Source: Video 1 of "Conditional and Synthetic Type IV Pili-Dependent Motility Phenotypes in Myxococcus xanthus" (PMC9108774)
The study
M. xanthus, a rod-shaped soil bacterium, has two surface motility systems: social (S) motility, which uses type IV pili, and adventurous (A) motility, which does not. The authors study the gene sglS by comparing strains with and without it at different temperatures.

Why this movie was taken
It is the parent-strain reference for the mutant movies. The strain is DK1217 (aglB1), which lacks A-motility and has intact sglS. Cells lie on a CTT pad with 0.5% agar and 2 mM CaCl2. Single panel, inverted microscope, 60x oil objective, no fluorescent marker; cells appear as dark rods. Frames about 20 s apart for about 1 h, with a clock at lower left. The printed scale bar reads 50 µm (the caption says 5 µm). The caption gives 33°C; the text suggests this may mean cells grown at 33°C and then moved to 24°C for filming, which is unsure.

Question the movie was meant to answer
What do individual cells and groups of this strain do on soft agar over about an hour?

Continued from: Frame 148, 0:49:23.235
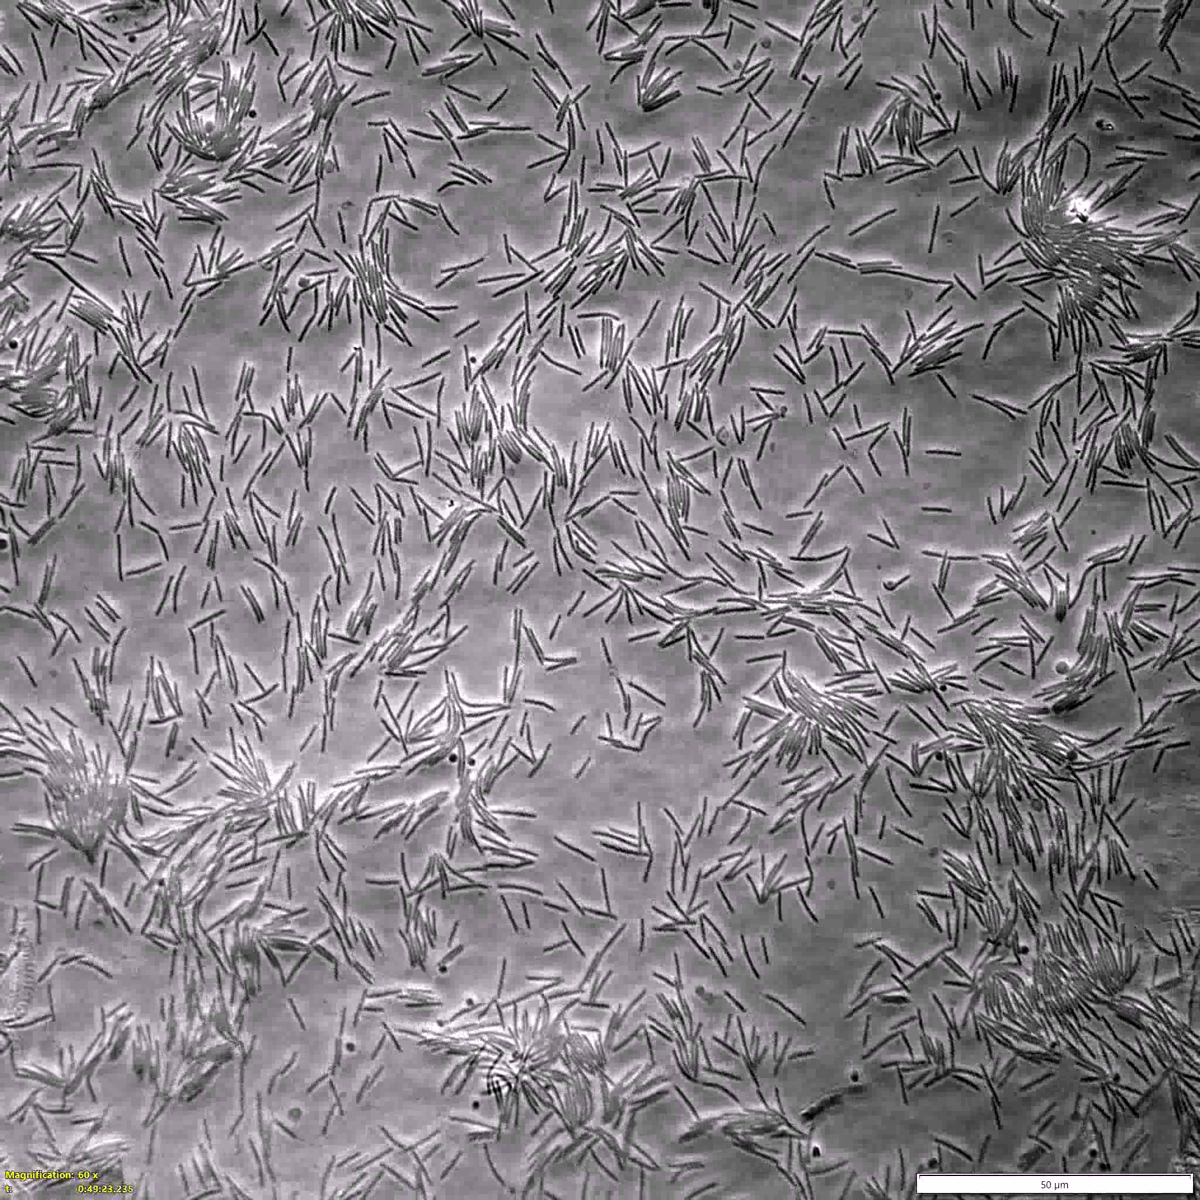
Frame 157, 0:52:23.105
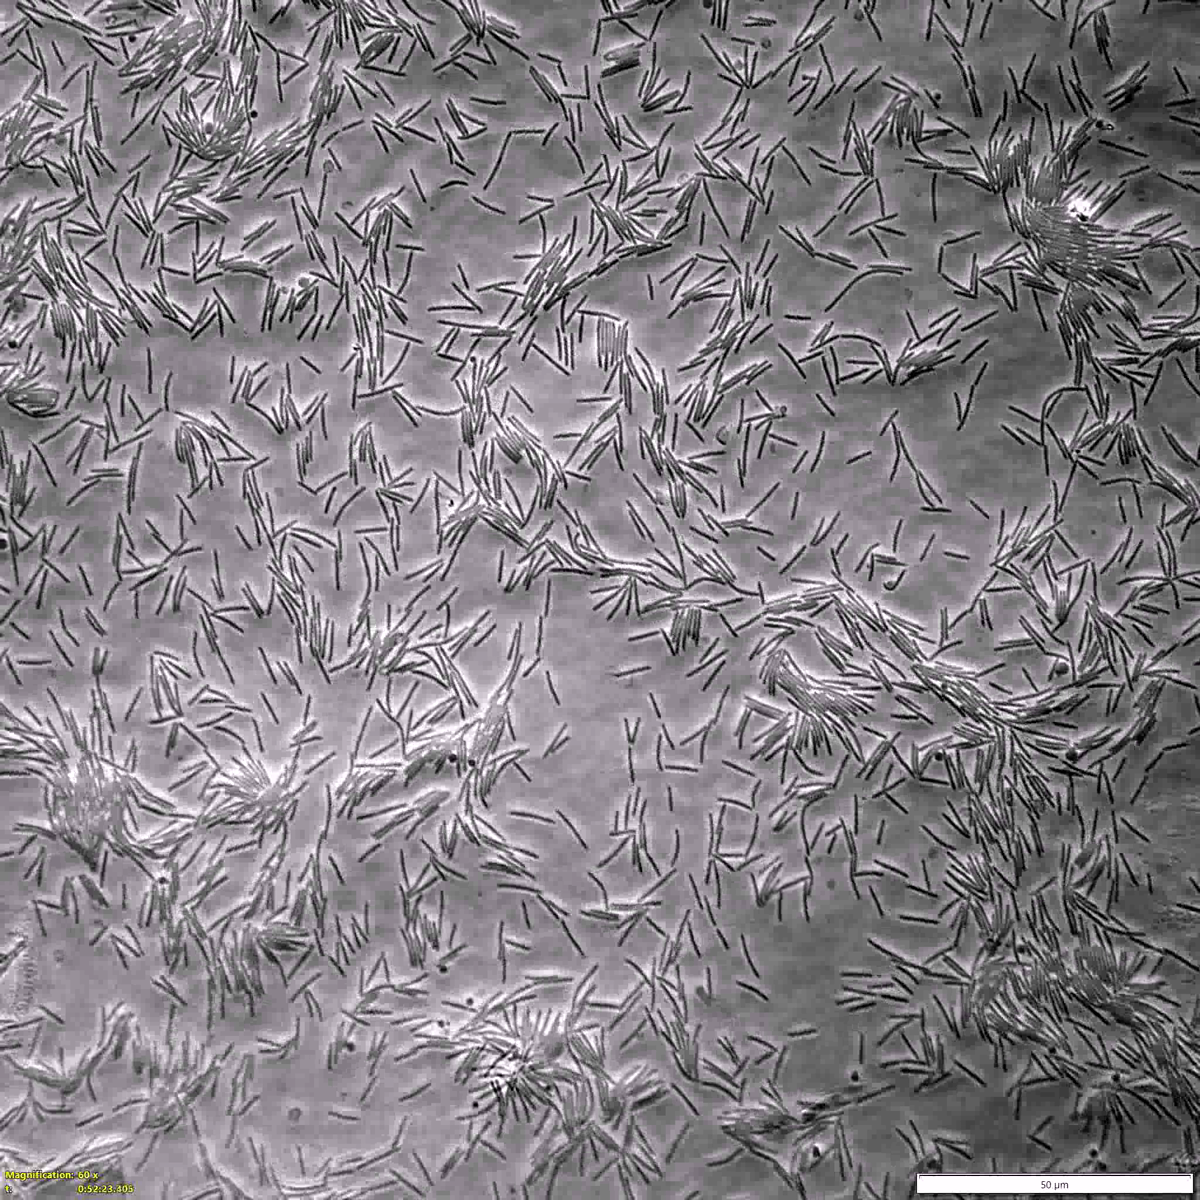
The cells have redirected traffic at the centre: the slanting file that had just formed broke up within about two minutes, while rods at its upper end became linked to the diagonal stream toward the large arch. That stream, which I described as thinning, is now more continuous and packed with aligned rods on its far side, so its thinning was only a lull. Left of the lost file, scattered rods lined up into a new stream slanting the opposite way. The same patch of agar can thus carry successive paths in different directions, suggesting that changing contacts with neighbours steer cells at least as strongly as any exopolysaccharide trail, though reversals could also contribute.

In the upper middle, loose rafts joined into a long, slanting stream, probably through pilus pulling and side contact. The dense upright bundle near the upper-left round body thinned, and the curved band beside the right-hand round body loosened. The small raft with its crossing rod still held.

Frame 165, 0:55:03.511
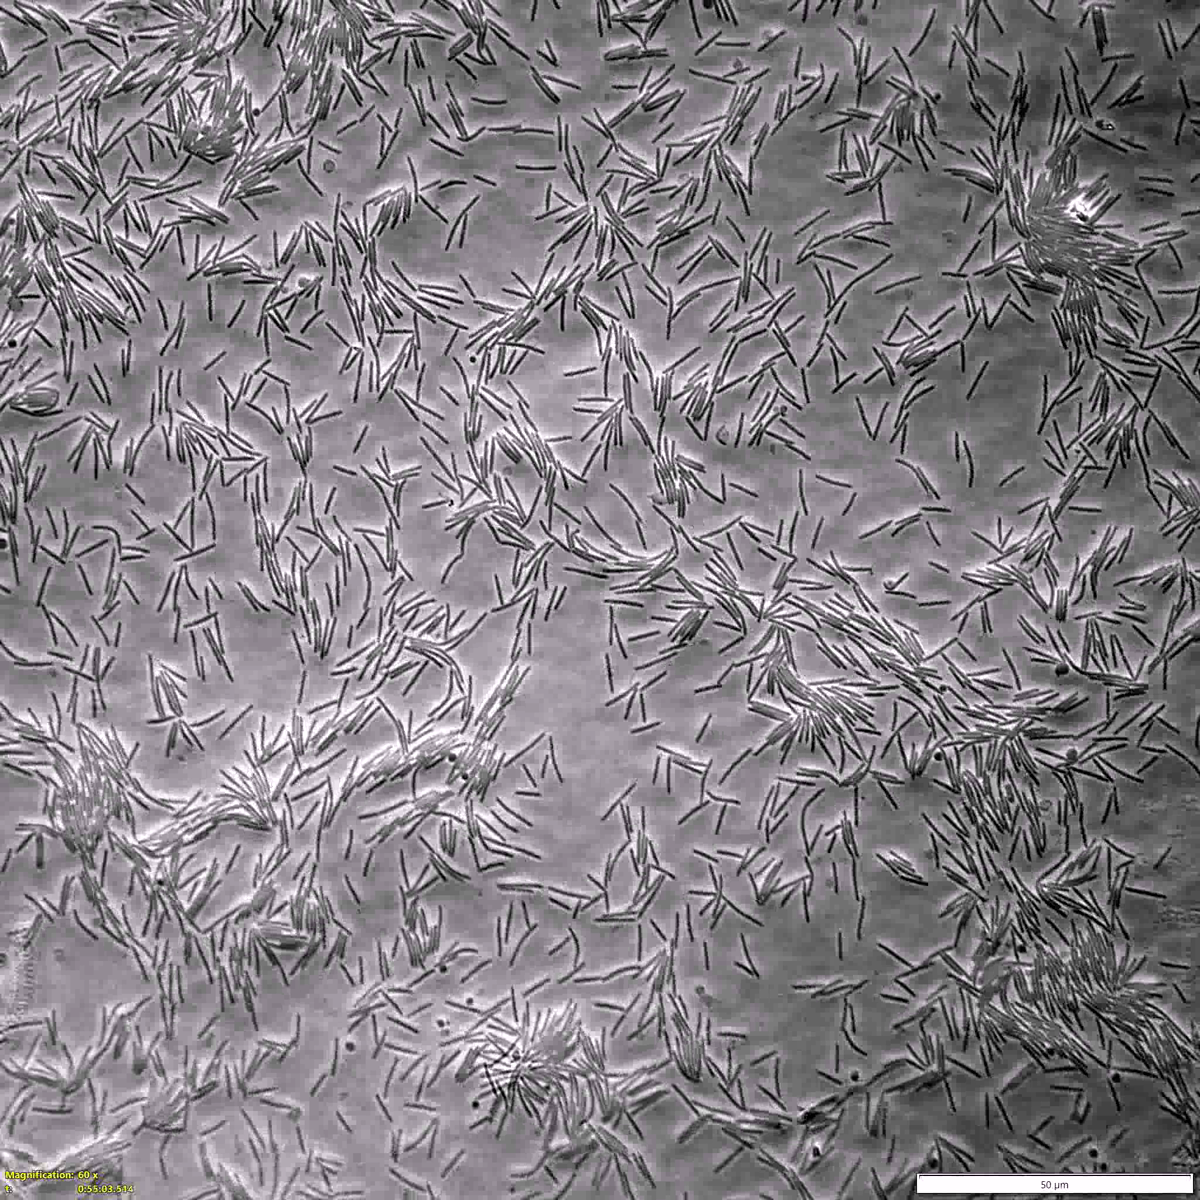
The cells have rebuilt the upper-middle stream at a new position. Its upper half broke into a star of splayed rods, while aligned rods gathered at its lower end and extended it down and left. The small raft with its crossing rod, which had held since about 0:49, began loosening within about a minute and is now replaced by rods slanting down from that stream, so its stillness was another pause. Arriving neighbours may have offered new pilus contacts, though spontaneous reversals could also have broken it up.

Above the paired round bodies, a crossed bundle opened within about 80 seconds into a loose, hollow arch. Below it, rods aligned into a curved band beside those bodies, and a continuous stream now links the lower-left column to its neighbouring fan. Another thin file runs from the dense lower clump to the group at its right. Pilus pulling followed by side contact probably built these links. The diagonal stream keeps its course although its local bends changed, again outlasting smaller groups.

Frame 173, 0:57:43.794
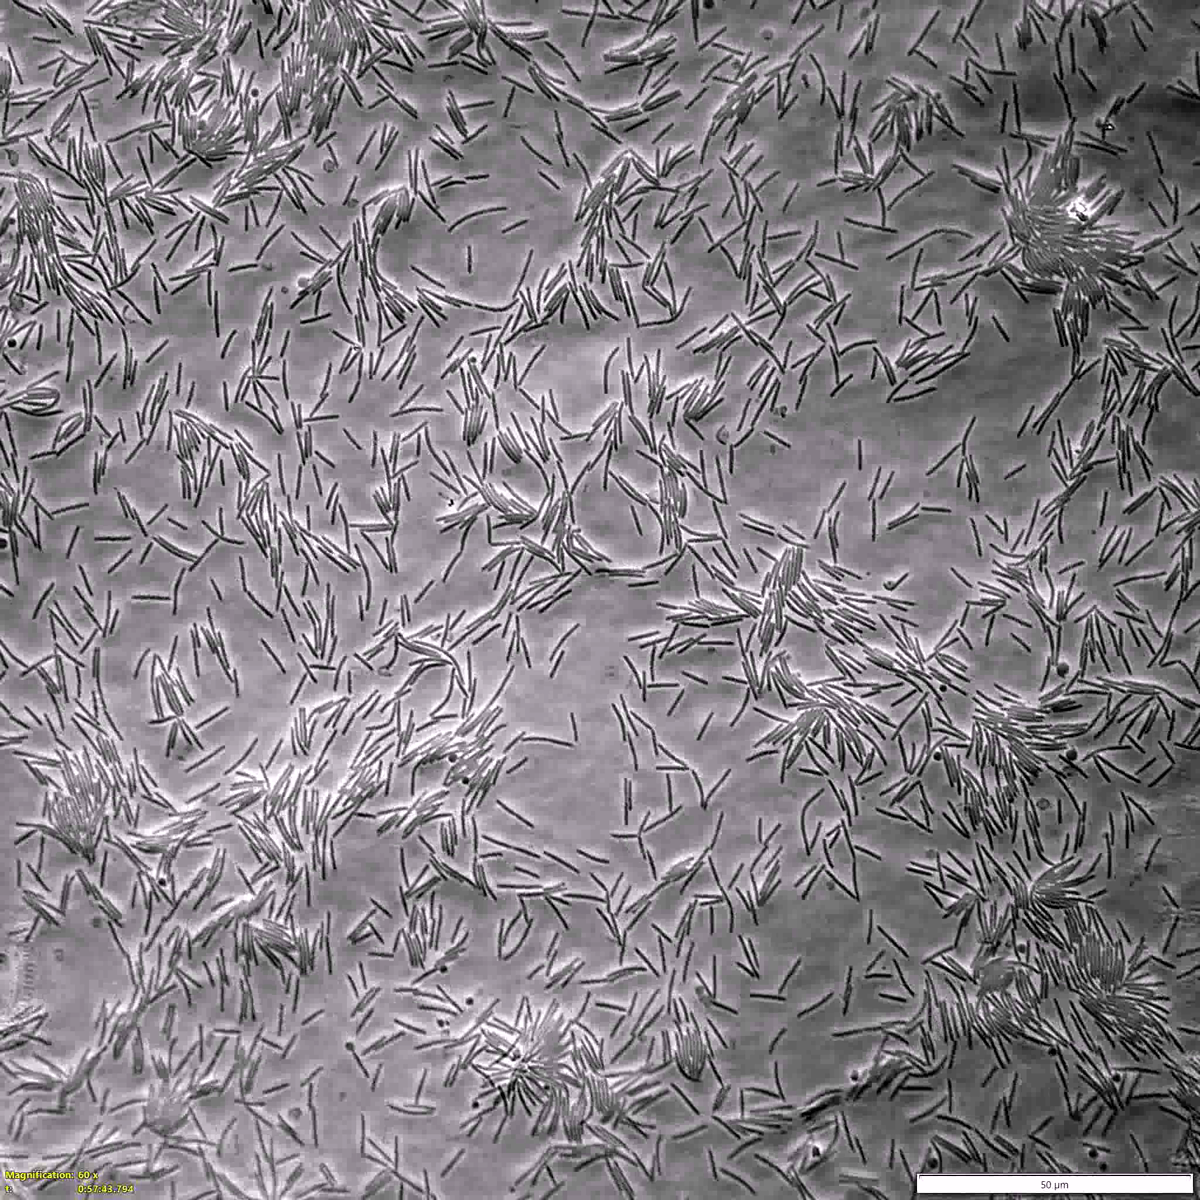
The cells have broken up the route that had seemed most durable. The diagonal stream toward the large arch split into short, differently angled rafts, while rods in its middle packed into an upright bundle across its former course. My idea that this route outlasts the groups feeding it therefore held only for minutes; the upright bundle suggests that neighbours turn cells at least as readily as any trail guides them.

The curved band beside the paired round bodies stayed smooth for about 80 seconds, then broke into staggered blocks within about a minute. The link from the lower-left column has parted, while the fan it fed has widened into slanting bundles. A small raft nearby hardly moved throughout, so the sorting is active but uneven.

New links balance these losses: the upper-middle star closed into a dense upright bundle, and a curved file joined the stream below it to the group at its left. Pilus pulling followed by side adhesion probably built both, though passing cells could also have aligned by crowding.

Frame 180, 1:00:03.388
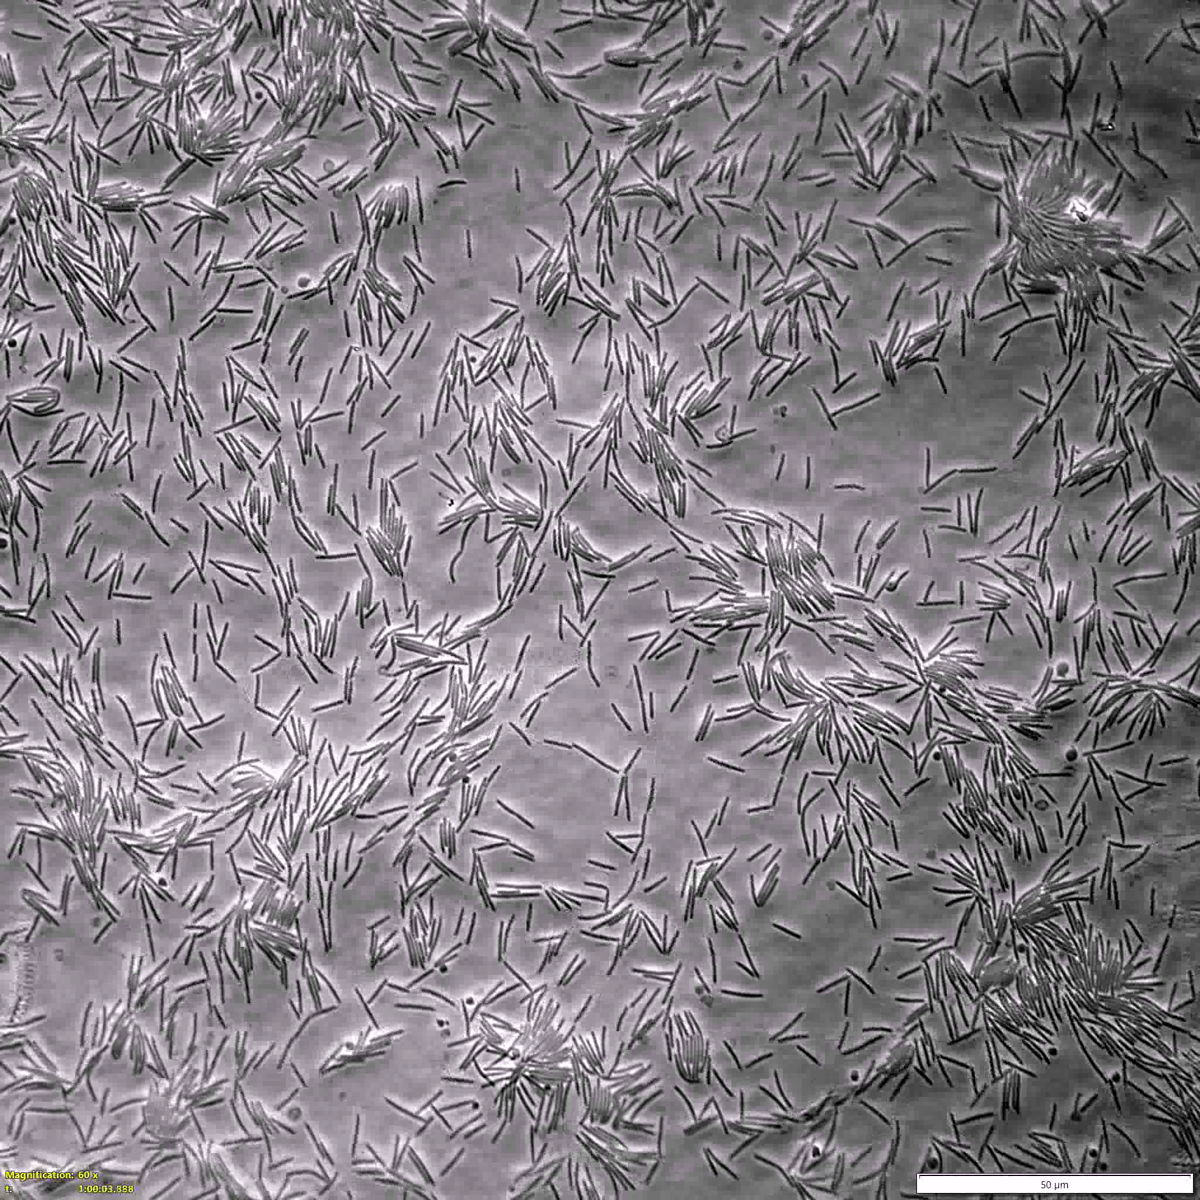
The cells have rebuilt the diagonal route they had just broken, so that loss lasted only about two minutes. The crescent's base opened within about a minute, and rods from its right arm then strung out down and right to the upright bundle lying across the old path. That bundle first fanned at its top, then swung into line with the new stream, which now continues toward the large arch. Pilus pulling on successive neighbours probably joined the groups, with side contact turning the bundle; leftover exopolysaccharide may help the same course return.

Meanwhile, the upper-middle bundle and the curved file beside it dispersed, while loose rods at mid-left packed into a tapered bundle. A tight raft at far left held. Sparse rods on the open agar right of the route also changed positions. Over one minute about three quarters of rods lying more than 2 µm from any other cell move, as often as rods beside neighbours, so touching is not required; pili 3 to 10 µm long (PMC4928896) could bridge such gaps.

After an hour these sglS-intact cells are more active than at the start: only about three in ten rods now keep their place for a minute, against about two thirds then. They constantly exchange partners without gathering into one aggregate.

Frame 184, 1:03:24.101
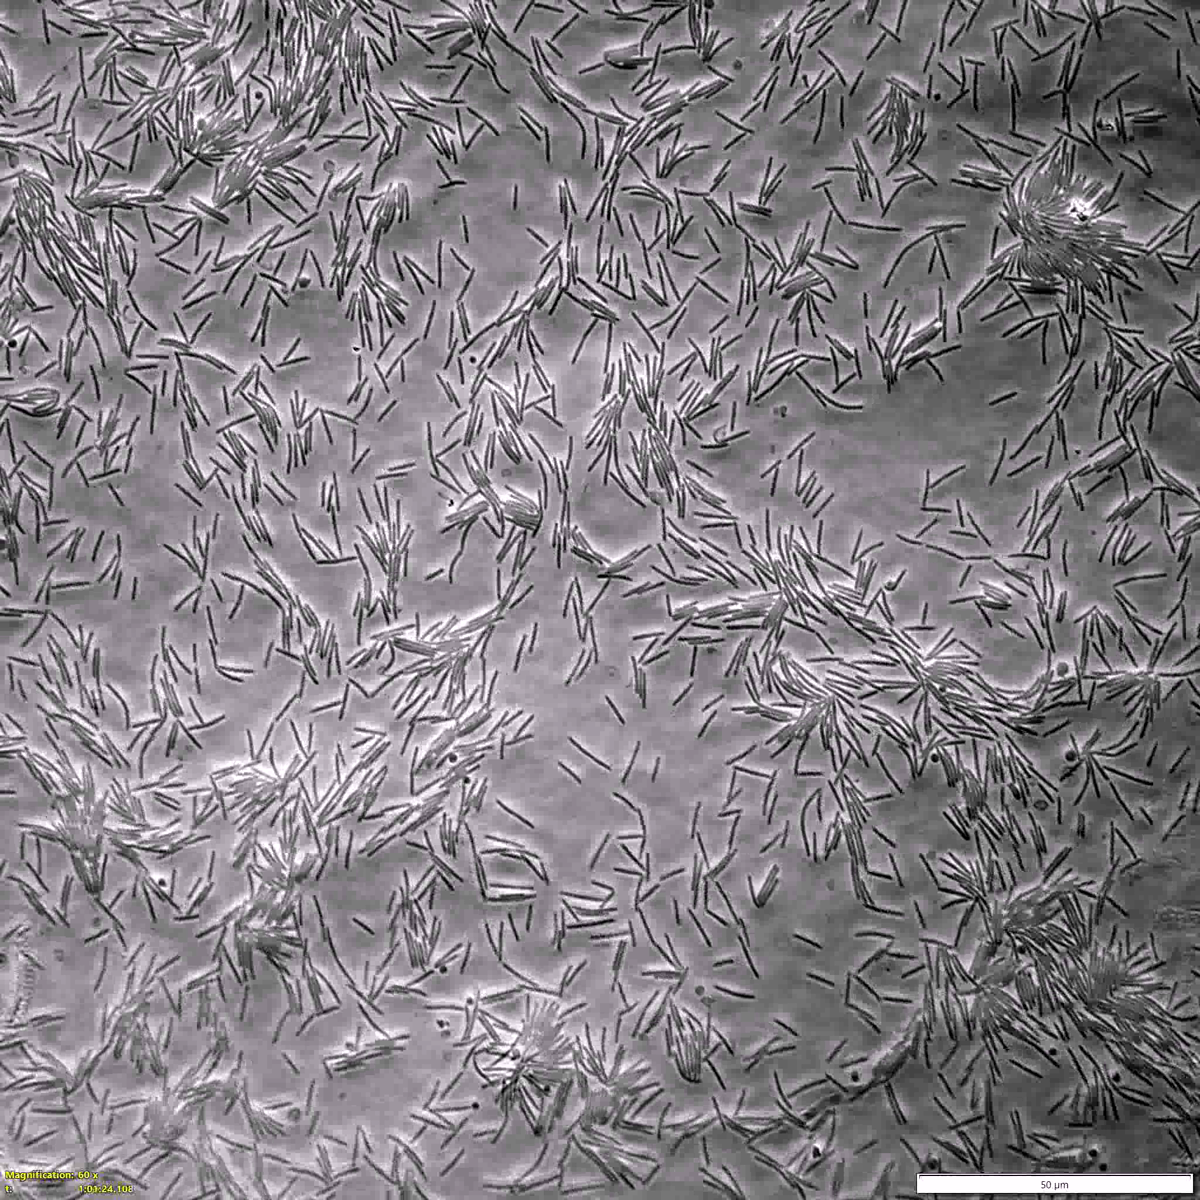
The cells are reinforcing the diagonal route while assembling a second one above it, all within about 80 seconds by the frame's own clock. The upright bundle that lay across the old path has opened, leaving its rods slanted along the stream, which now runs more continuously toward the large arch. Beyond it, a thin pole-to-pole file reaches the group at the right. In the upper middle, scattered rods first gathered in a small fan, then joined the upright bundle in one slanting stream. Pili pulling on successive neighbours or exopolysaccharide probably drew these cells together, with side contact aligning them.

Links failed just as quickly: the file feeding the crescent's left arm broke within about 20 seconds, and the tapered mid-left bundle splayed into loose upright rods, so its tight packing was brief. A crossed group in the centre kept its shape, and a lone rod on open agar above hardly moved. That rod is an exception: most rods with open agar around them changed position within a minute, at least as often as rods touching others, so movement is uneven between cells but not confined to groups.

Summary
These *M. xanthus* rods lack A-motility, so type IV pili are the likely motor. In other work, pili grip neighbours or exopolysaccharide and retract, pulling cells forward; pili and exopolysaccharide are invisible here. At the start (frame clock 0:00:19) the cells lay in crowded patches separated by open agar. By 0:06 many had moved a cell length or more, forming files that broke up by 0:10. Thereafter they repeatedly gathered into bundles, arches and streams, often lasting only minutes. Some bundles shifted or drained onward (0:20–0:27, 0:43–0:49), and one diagonal route was built, lost at 0:58 and restored by 1:00. The cells also became steadily more active: about two thirds of separately visible rods kept their place for a minute at the start, about four in ten by 0:24 and three in ten at the end, with the rearrangement quickening in every part of the field. Cells spread into the open agar mostly in the first quarter of an hour; afterwards coverage stayed about equally patchy, and the total area covered by cells hardly changed. They did not form one aggregate, although one packed raft, over 30 µm long, assembled beside the bright body by 0:40 and lasted. Side contact probably aligned cells, while reversals or lost attachments may have released them. Movement continued to the last frame, whose own clock reads 1:01:24, not 1:03:24.

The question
For groups, the movie answers clearly: this strain moves throughout, increasingly so, as small, changing bundles and streams that join, split and rebuild within minutes. The round bodies stay in place to within about 1 µm over the hour, which argues against drift. For individuals, the answer is partial. Rods more than 2 µm from any other cell move within a minute as often as rods beside neighbours (about 40% early, 85% late, against 35–40% and 70%), so touching is neither required nor sufficient. Most of these rods still have others within reach of pili 3–10 µm long, and elsewhere S-motile cells were reported to move only within a cell length of a neighbour (PMC4928896); too few rods here are farther away to test that. Crowding and 20-second intervals prevent reliable tracking, so speeds and reversals remain unmeasured. This movie alone cannot show that pili drive the movement, what SglS contributes, or the filming temperature. The companion movies help with SglS: at the captioned 33°C the *sglS* deletion mutant hardly moves (about 98% of rods still over a minute), whereas at 24°C both strains move. Each is a single field.

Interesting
First, activity roughly doubles over the hour without more of the field becoming covered by cells. Recovery from mounting, accumulating exopolysaccharide, or a change in temperature or pad wetness could each explain it. I am confident of the trend but not its cause; filming fresh cells on a pad already conditioned by other cells, at a monitored temperature, would separate these.

Second, rods curved around the stationary bright body from 0:10, and two rafts beside it fused by 0:40 into a packed group that remained at 1:01, while most small groups dissolved. The body may supply anchoring material, nutrients or merely an obstacle. I am fairly sure of the accumulation but not its cause; inert beads, with and without exopolysaccharide, would test it.

Third, the diagonal route returned along nearly its old course within about two minutes. Leftover exopolysaccharide could guide cells, but remaining neighbours could too. Confidence is low. Labelling exopolysaccharide, tracking cells and comparing an exopolysaccharide-deficient mutant with and without added exopolysaccharide would separate these.

Fourth, the thick lower clump looked smaller and flatter by 0:49 and 1:01, while its edge exchanged rods. Cells may leave upper layers as pilus traction overcomes adhesion; rods elsewhere stay as sharp as at the start, so a focus change is a weaker explanation. Confidence is moderate. Confocal stacks of sparsely labelled cells, including a non-retracting *pilT* mutant, would test it.

